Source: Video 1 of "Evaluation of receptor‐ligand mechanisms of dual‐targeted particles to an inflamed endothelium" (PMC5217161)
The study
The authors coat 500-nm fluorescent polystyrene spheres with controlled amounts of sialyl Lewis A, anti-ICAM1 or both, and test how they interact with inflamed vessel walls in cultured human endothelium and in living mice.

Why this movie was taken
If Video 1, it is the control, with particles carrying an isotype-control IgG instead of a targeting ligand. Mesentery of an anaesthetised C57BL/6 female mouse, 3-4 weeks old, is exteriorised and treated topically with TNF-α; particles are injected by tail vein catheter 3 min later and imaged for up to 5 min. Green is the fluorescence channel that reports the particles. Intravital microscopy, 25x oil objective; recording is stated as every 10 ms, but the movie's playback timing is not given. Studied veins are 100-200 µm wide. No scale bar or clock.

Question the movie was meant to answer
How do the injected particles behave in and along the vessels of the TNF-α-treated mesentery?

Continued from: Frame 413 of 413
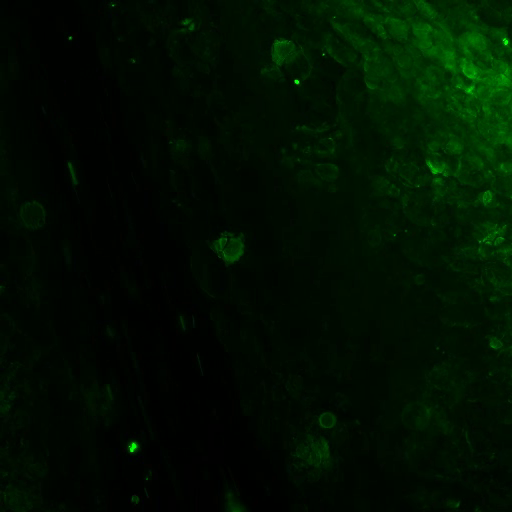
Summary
Inflamed mesenteric venules normally slow leukocytes with selectins and hold them with ICAM-1; capture must beat shear during brief wall contact. Here blood swept most fluorescent particles past the endothelium, but some crept or paused and a few were held. Times are frame numbers, because no reliable clock exists.

In frame 1 the vessel carried a few streaks. By frames 8-15 streaks and lumen haze had increased, probably as the tail-vein bolus arrived; short streaks near the walls and longer ones nearer the axis fit laminar flow. The longest streaks then shortened, being shortest near frames 69-74, and partly recovered by frames 107-130; slower flow and sampling of near-wall layers cannot be separated.

Two spheres stopped in the stream by about frame 54. Their site persisted to frame 413, sharp or blurred with focus. At the outer wall, creeping bodies merged with one held there by frame 80; this lobed body and, from about frame 104, a small dot beside it lasted to the end. Slow movers in frames 98-101 and 207-213 ran the same way, probably downstream. Streaks became sparse after about frame 158. The lumen darkened steadily while tissue beyond the companion band brightened to a plateau near frame 260.

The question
The movie answers this partly. Injected particles mostly transit: streaks were replaced from frame to frame while tissue landmarks stayed put. A minority interacted: a tiny dot held during frames 75-87, a sphere near the inner wall crept and then paused over frames 98-111, and the pair in the stream stayed from frame 54. The pair sharpens with the streaks and blurs when the settled tissue particle is sharp, so it is the best candidate for particles on the vessel wall; the lobed body's depth is less certain. Held bodies did not build up late in the movie. The study's IgG-labelled movie, a shorter one in another vessel, shows streaks without a resolved held body in the lumen, whereas the movies in the places of Particles C and I end with crowded, stationary particles in the vessel. File order suggests this is Particle B, with sialyl Lewis A alone. Weak, reversible selectin contact would fit, but nonspecific sticking and particle-bearing leukocytes are not excluded, and one movie cannot show an effect of TNF-α.

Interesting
1. The broad companion band glows diffusely in frame 1, brightens with the general haze, yet never shows resolved particle flow, and is dim later. It could be a lymphatic, a poorly perfused vessel or a vessel out of focus. Confidence in any one is low. Brightfield red-cell imaging, a plasma dye and lymphatic staining (LYVE-1, Prox1) would separate them.

2. The lobed body was joined by creeping pieces and then resisted flow for over 300 frames. It may be a particle clump or particle-bearing leukocytes, meaning cells might retain spheres. I am confident it persists, but unsure of its identity and depth. Label leukocytes (Ly6G, CD45), platelets and endothelium, then take optical sections.

3. Tissue fluorescence beyond the companion band rises smoothly while the blood clears. Dye shed from particles, particle uptake or autofluorescence could explain it; confidence in any one is low. Imaging uninjected tissue under the same light, and injecting particle-free supernatant, would test this.

4. Granular, faceted cells persist beside the vessels. Some may be mast cells: in surgically exposed cremaster, mast-cell products release stored P-selectin within minutes (PMC4396399). P-selectin binding also needs sulphated tyrosines on the ligand's protein scaffold (PMC10798956), so sialyl Lewis A alone might bind it weakly. Confidence is low; no degranulation was shown. Avidin labelling, a mast-cell stabiliser and selectin-blocking antibodies would test this.

